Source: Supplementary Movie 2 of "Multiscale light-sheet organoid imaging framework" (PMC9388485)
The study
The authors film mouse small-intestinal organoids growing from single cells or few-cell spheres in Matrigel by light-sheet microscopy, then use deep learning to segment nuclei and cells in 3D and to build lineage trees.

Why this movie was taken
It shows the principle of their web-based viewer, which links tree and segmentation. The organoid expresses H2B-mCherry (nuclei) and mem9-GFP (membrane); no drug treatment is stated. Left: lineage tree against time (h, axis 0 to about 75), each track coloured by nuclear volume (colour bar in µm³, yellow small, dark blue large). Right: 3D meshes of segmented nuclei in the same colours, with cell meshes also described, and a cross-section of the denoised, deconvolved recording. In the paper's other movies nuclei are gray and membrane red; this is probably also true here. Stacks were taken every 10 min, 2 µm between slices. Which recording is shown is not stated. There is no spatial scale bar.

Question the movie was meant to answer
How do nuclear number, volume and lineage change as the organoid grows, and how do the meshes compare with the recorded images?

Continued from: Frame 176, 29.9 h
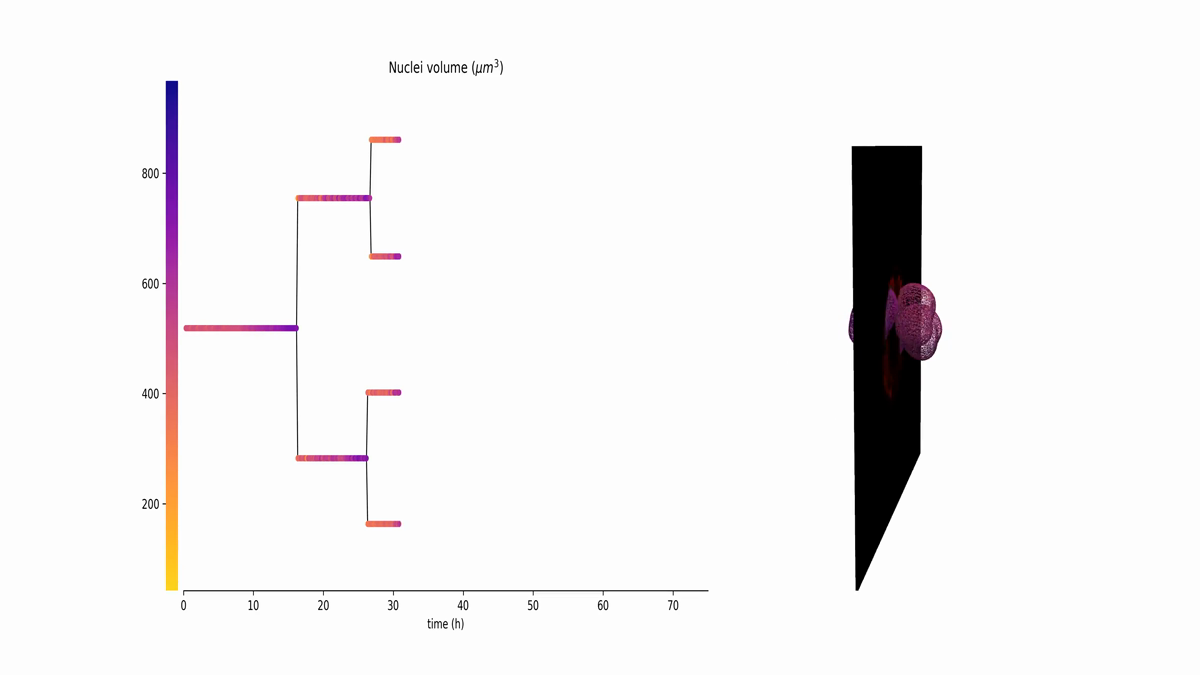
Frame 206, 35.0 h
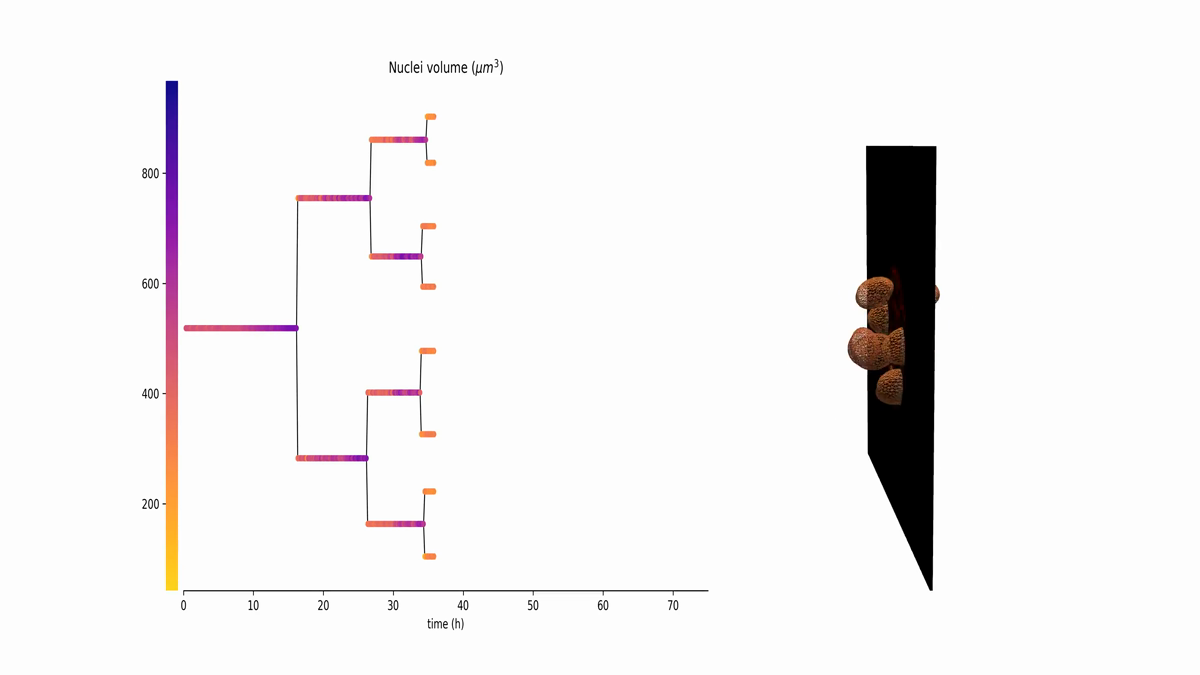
The organoid has gone from four to eight cells, completing a third round of division within about an hour (roughly 33.8–34.7 h on the tree axis). One cell from each sister pair divides first, at nearly the same time; the other two, still large beside small newborn nuclei, follow within the hour. Timing therefore differs about as much between sisters as between cousins, and the cycle has shortened to about 8 h, as expected of rapidly proliferating progenitors.

The abrupt enlargement never returned to its starting level. The mothers fluctuated between roughly 460 and 730 µm³ until division, which weakens transient osmotic swelling. They divided at about 620–720 µm³, much like the previous generation, and the newborns, near 240–340 µm³, are smaller than the last. Both facts argue against a lasting calibration shift. In an 8 h cycle, compressed S-phase growth becomes a more serious candidate, though its suddenness and synchrony remain unexplained.

Before division, the nuclei sat around a central gap. That fits peripheral nuclei in a polarising sphere, but cytoplasm could fill it. The probable mem9-GFP signal is a faint band between nuclei, with no lumen resolved.

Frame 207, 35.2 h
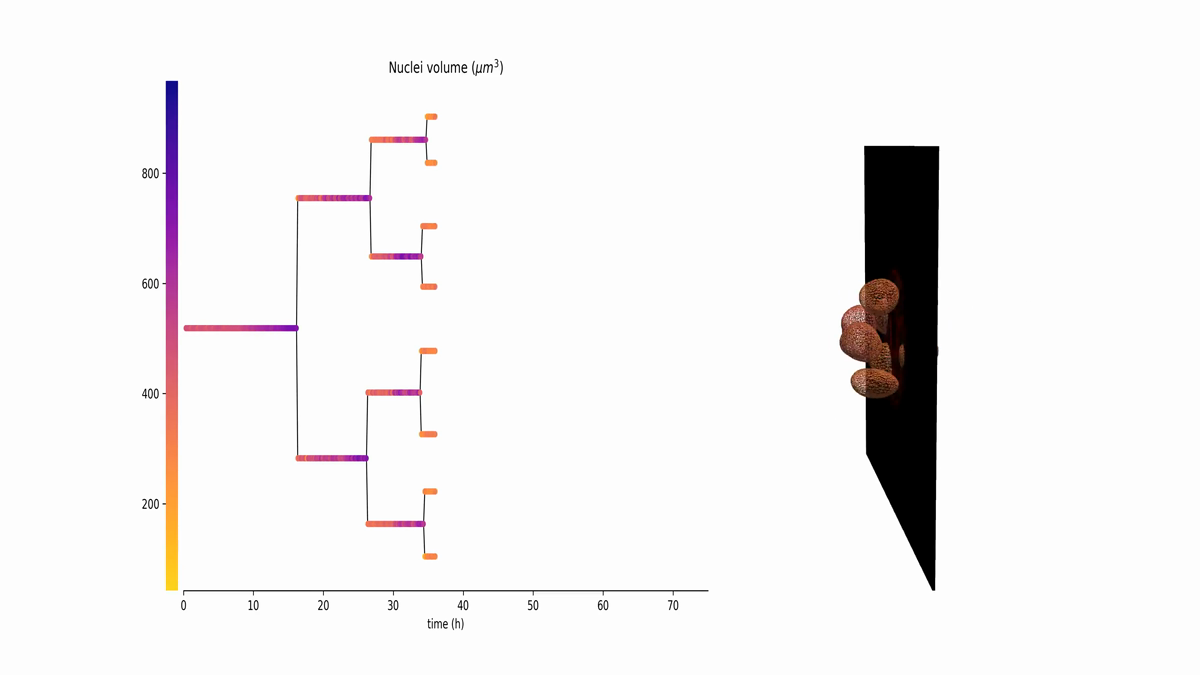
The eight cells are in early interphase of their fourth cycle, at about 36 h on the tree axis. No track has split, as expected one to two hours after birth. Most nuclei stay near 250–350 µm³. Two neighbouring nuclei look slightly larger than the rest, which could reflect earlier re-expansion after mitosis in the older newborns, but the difference is close to the flicker.

The nuclei have changed places: two now overlap to one side of the cluster, and a flattened, oval nucleus sits at one end. That is a large change for about one imaging step, so the cluster is probably still rotating or its newborn cells are settling into position, although the plane also exposes different nuclei. The oval shape could reflect crowding or orientation.

The faint, probable mem9-GFP signal runs as thin streaks alongside the nuclei, consistent with cell borders. The earlier central gap cannot be followed here, and no lumen is resolved.

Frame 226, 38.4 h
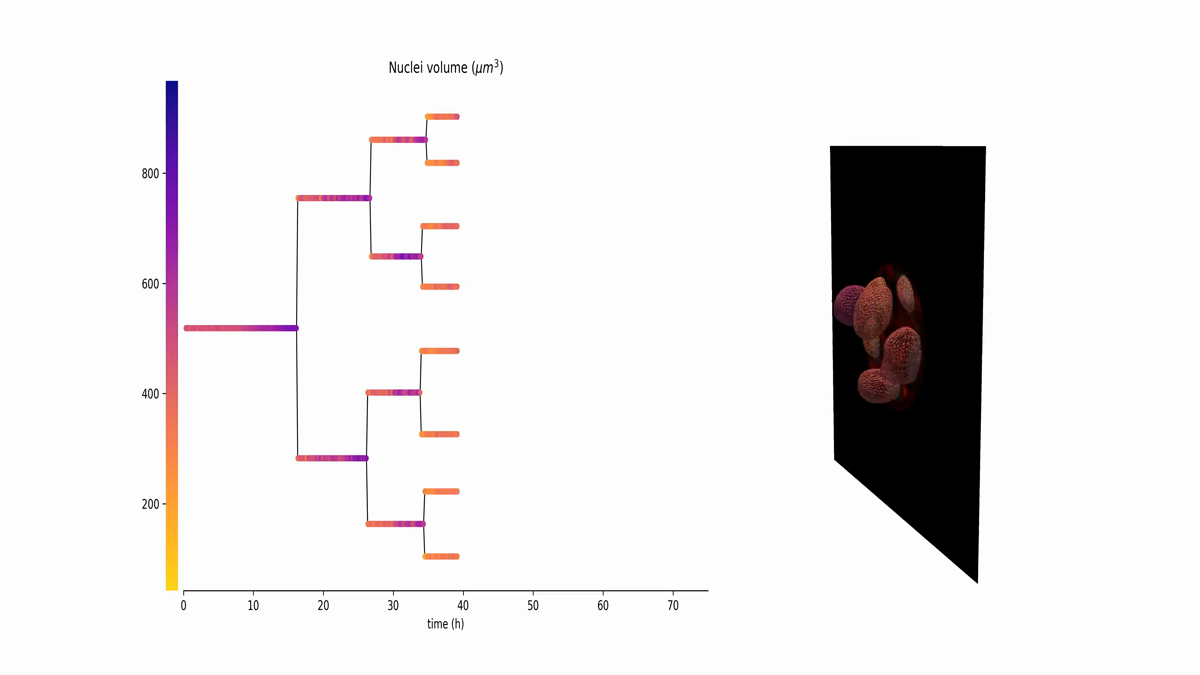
The eight cells are growing through interphase of their fourth cycle, and none has divided by about 39 h on the tree axis. Most nuclei rise gradually from roughly 240–330 to 300–380 µm³ at four to five hours old, consistent with G1 growth or entry into S phase. This slow climb contrasts with the abrupt, shared enlargement of the previous cycle.

One nucleus ends clearly larger, near 470 µm³, matching the dark tip of the uppermost track. That cell belongs to the last pair born, so a lead in cycle age does not explain it. Because the jump is confined to the newest point or so, a segmentation fluctuation is as likely as real growth.

The nuclei keep changing places, but several repeatedly lie toward the outside, with probable mem9-GFP bands between and inside them. This revives the idea of peripheral nuclei around a shared apical or cell-contact region, as in a polarising sphere. The bands could equally be lateral borders, and no open lumen is resolved.

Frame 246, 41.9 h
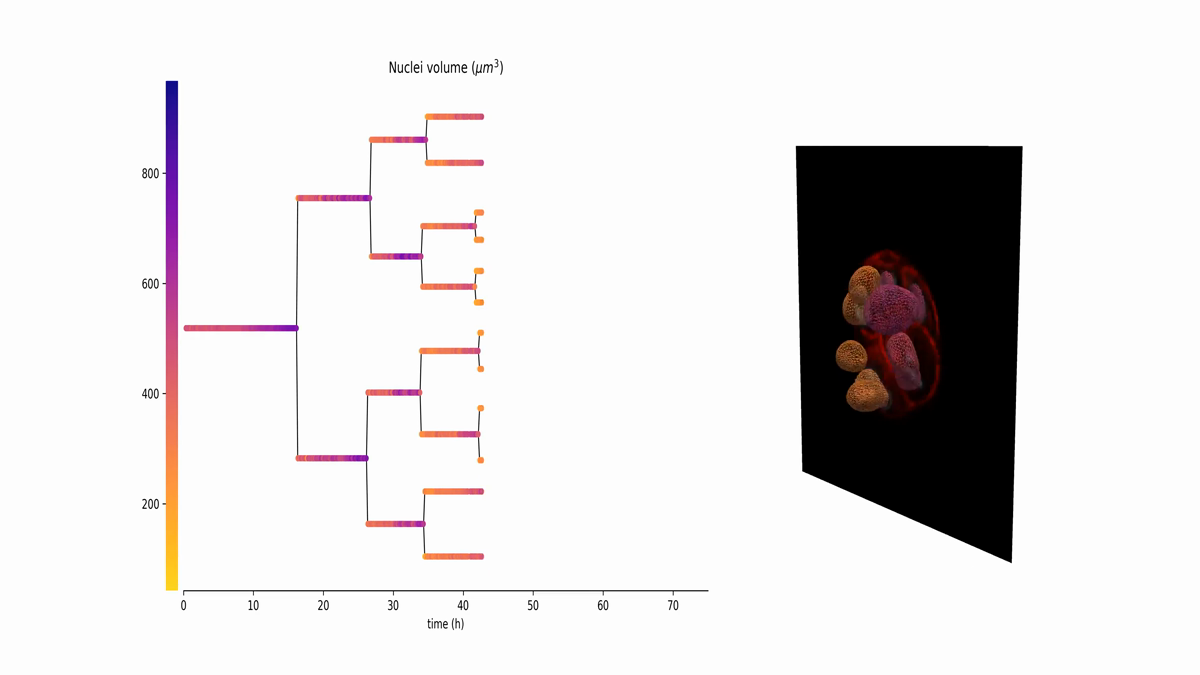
The organoid has gone from eight to twelve cells partway through its fourth round of division, at about 42.5 h on the tree axis. One sister pair from each half of the lineage has divided, the first near 41.7 h and the other about half an hour later. These four cells came from the mothers that divided first last time, so division order is carried over between generations. Sisters nearly coincide after roughly 8 h cycles, probably reflecting inherited cell-cycle state and birth time.

Before division, nuclei broadly enlarged to about 450–550 µm³, making real growth more plausible for the large nucleus I questioned earlier. Newborns are only about 200–250 µm³, beside undivided nuclei near 500. The continued decline in birth size suggests division is outpacing nuclear growth.

The probable mem9-GFP signal strengthens between nuclei during the first divisions, then outlines the organoid's edge and enclosed dark areas. These are probably cell interiors; one could be an early lumen, but apical identity is unproven.

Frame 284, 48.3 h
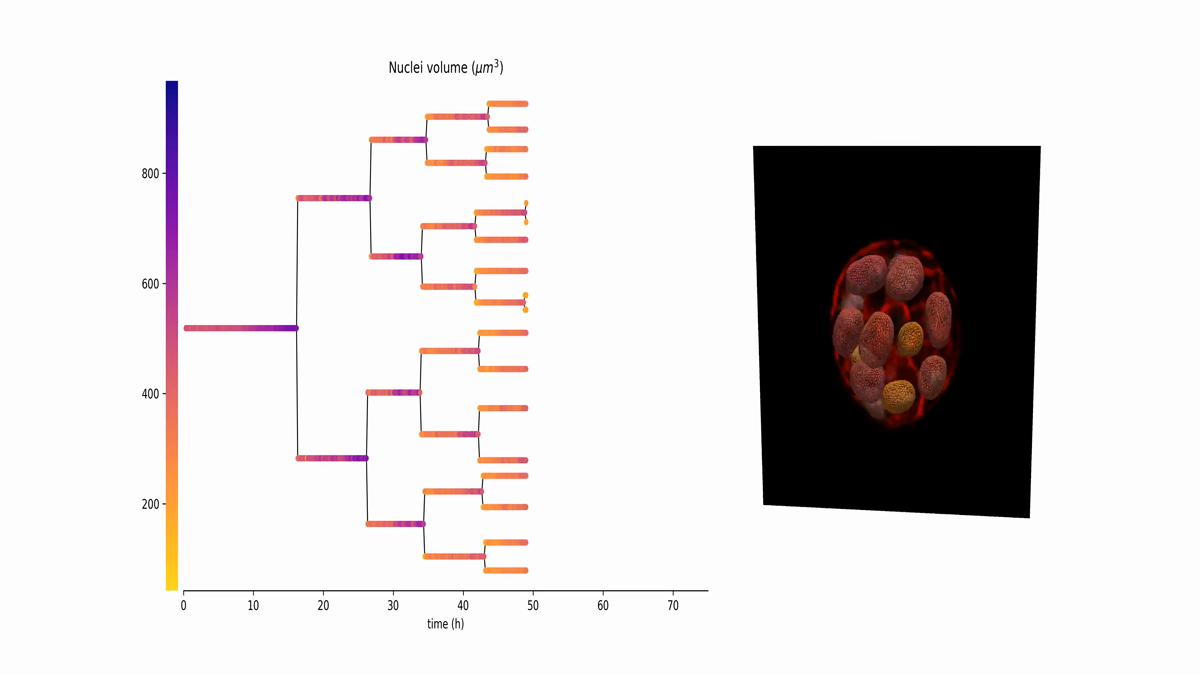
The organoid has completed its fourth round of division to reach sixteen nuclei and has just begun the fifth, giving eighteen at about 49 h on the tree axis. The last four mothers divided by about 43.5 h, so that round spread over roughly two hours, against one for the previous round: synchrony is loosening. The two newest divisions come from cousins in the branch that led last time, after about 7 h; their sisters have not yet followed, but the lag is still too short to show real divergence.

Between divisions, nuclei grew gradually from about 200–300 to roughly 300–450 µm³, and the newborns are near 200 µm³ or below. Most mothers now divide with smaller nuclei than before, as expected if volume is being partitioned faster than it is replaced.

The main structural change is at the centre. From about 44 to 46 h, repeated sections show probable mem9-GFP as a bright closed ring around a dark, nucleus-free pocket, with straighter membranes running out from it between the peripheral nuclei. This is best read as cells converging on a shared apical surface around a small early lumen, although a single cell cut above its nucleus could look similar and no apical marker is present. Nuclei and membranes later hide part of the pocket.

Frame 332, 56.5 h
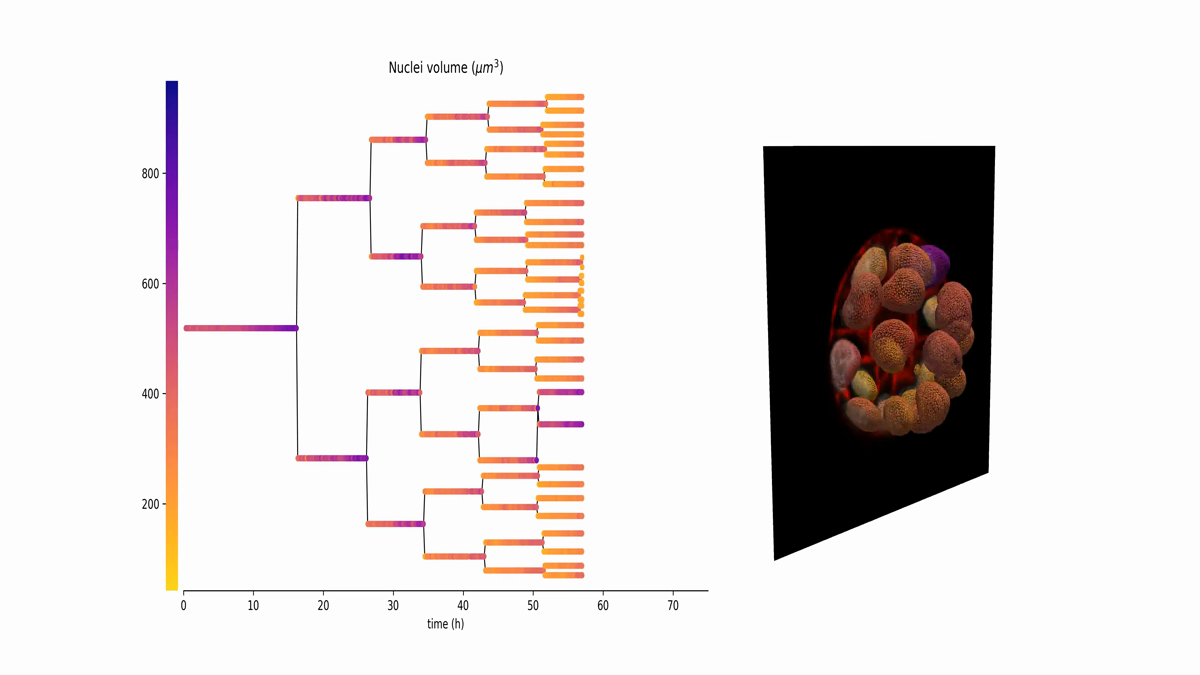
The organoid has finished its fifth round of division and begun the sixth, reaching about 34 nuclei near 57 h on the tree axis. The fifth round ran from about 48.5 to 52 h, wider than before. The leading branch's lagging sisters followed within half an hour; four cousins there are now dividing after about 8 h, while equally old relatives wait, so inherited timing is still loosening.

One sister pair behaved differently. Near 50.3 h the two tracks, until then separate nuclei of about 450–600 µm³, both jump to about 730–750, so the pair is segmented as one nucleus. One or two steps later a single division yields two daughters rather than four. Their nuclei settle near 480–520 µm³ and reach about 630–670, against roughly 230–430 for the others. This fits failed cytokinesis at about 42 h, leaving a binucleate cell whose chromosomes then pooled on a shared spindle. In human epithelial cells, bipolar division of such binucleate cells does give near-tetraploid daughters [PMC5355243]. Cell fusion or a linking error is possible, though lasting enlargement in both daughters favours real polyploidy.

Nuclei remain mostly peripheral around a membrane meshwork, and dark pockets bounded by bright membrane recur near the centre. A small lumen persisting there is likely, but it cannot be followed continuously.

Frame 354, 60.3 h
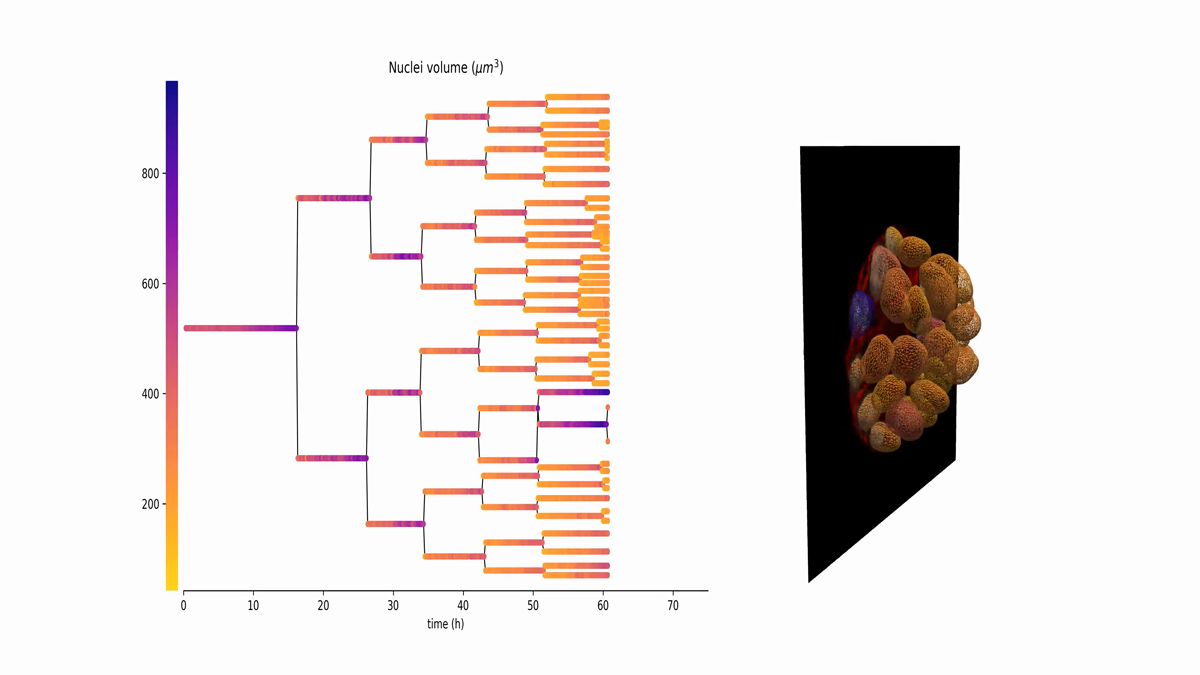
The organoid is well into its sixth round of division, rising from about 34 to roughly 50 nuclei by about 60.5 h on the tree axis. The leading branch finishes by about 59 h and the neighbouring ordinary branch follows, while several later-born cells still wait. This round has already lasted about four hours, longer than the whole fifth, so inherited order persists as synchrony loosens. Most newborn nuclei are near 150–250 µm³, beside undivided ones around 350–450.

The two probably tetraploid sisters keep growing to about 850–900 µm³, roughly twice their relatives' size. One then divides after nearly 10 h, into two daughters near 350; the other has not. This supports doubled DNA content and shows that at least one enlarged cell still cycles, perhaps slightly more slowly. Two daughters suggest a bipolar spindle, though chromosome segregation is unseen.

Nuclei crowd the periphery, and a darker central area appears late among the membranes. It fits the early lumen suggested by the earlier central ring, though a section through cytoplasm cannot be excluded.

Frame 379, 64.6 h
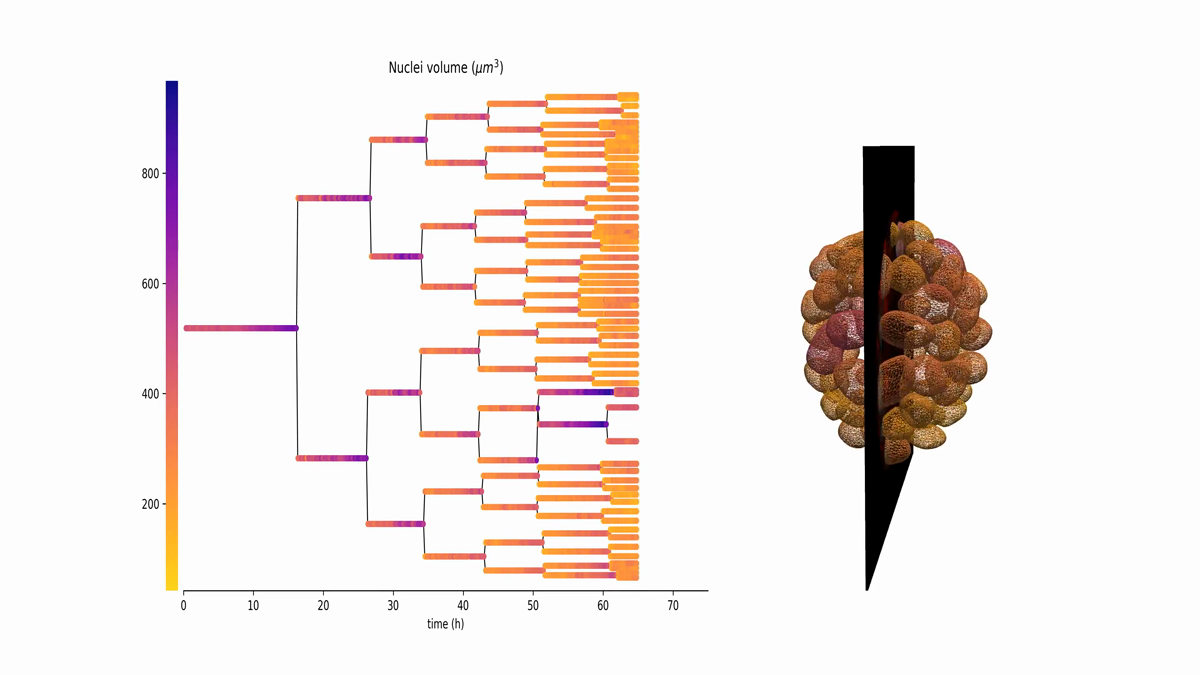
The organoid has completed its sixth round of division, with every track split by about 63 h on the tree axis, giving roughly 60 nuclei by 65 h. The round took about 6 h, twice the fifth. The slowest ordinary cells needed about 10–11 h, against about 8 h before. Even the leading branch came apart: one half kept to about 7.5–8 h, while the other took roughly 8.5–10 h. Cycle lengthening, as well as birth order, now spreads division times.

The second probably tetraploid cell divides near 61.5 h, after about 11 h. Since ordinary cells took similarly long, my suggestion that doubled DNA slows the cycle is weakened. Its daughters are near 450 µm³ and their cousins about the same or only a little smaller, against about 200–350 for most others, so enlargement is inherited through a second division.

The nuclei now form a shell with see-through gaps, consistent with a single epithelial layer around a nucleus-free interior. Because the meshes omit cytoplasm, this strengthens the case for a lumen without proving it.

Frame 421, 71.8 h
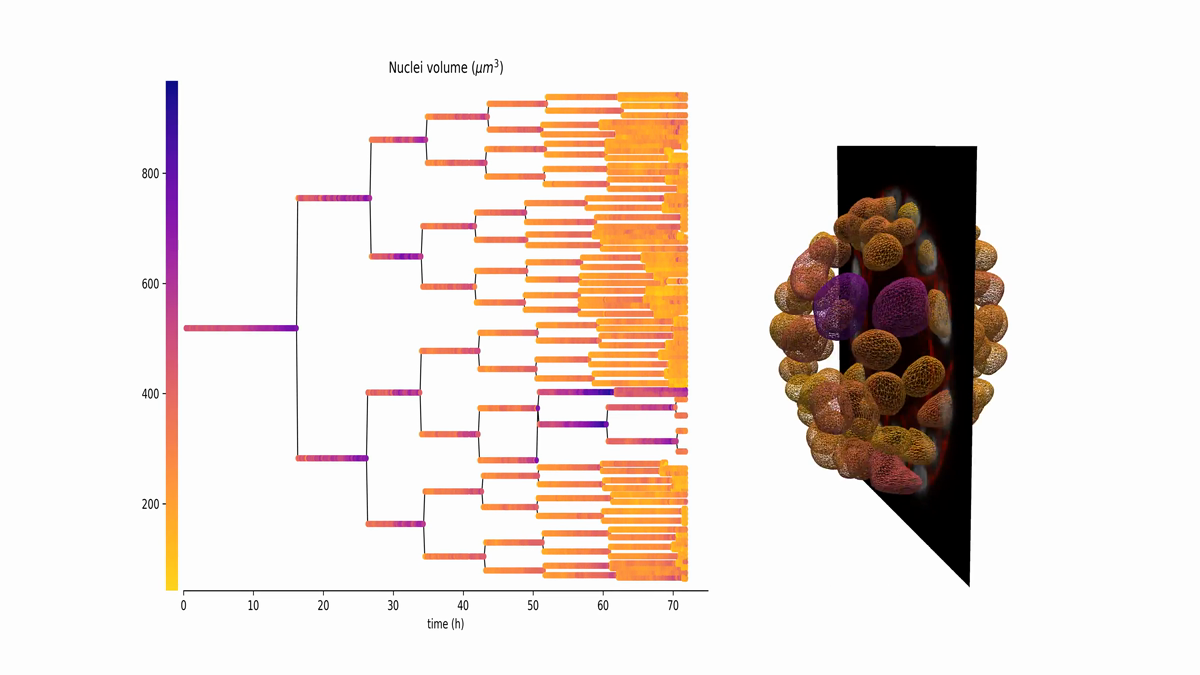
The organoid has entered its seventh round of division and holds well over 60 nuclei by about 72 h on the tree axis, though tracks are now too crowded to count. The leading branch goes first again, from about 66 h, roughly 9 h after birth; other branches follow over several hours while some cells still wait. Birth order therefore still biases timing, although synchrony has largely dissolved. Most nuclei are about 150–350 µm³.

For the first time, tracks also end without dividing. Two newborn nuclei, near 100–150 µm³ and so smaller than their peers, stop about an hour or less after birth, at roughly 68.7 and 69.5 h, while their sisters continue. They may be dying cells being shed; in grown intestinal organoids, cells die by extrusion into the lumen, often one sister only [PMC9708068]. Losing small nuclei from the segmentation is equally possible.

In the probably tetraploid family, one pair of sisters divides near 70.5 h, after about 10 h. Their cousins appear undivided, and two nuclei at about 600–700 µm³, close neighbours in the shell, are probably theirs.

The recorded section now shows nuclei and probable mem9-GFP along the organoid's rim, with a largely dark interior. Packed cytoplasm should be crossed by membranes, so this fits an expanded lumen, though meshes cover part of it. No crypt bud is visible.

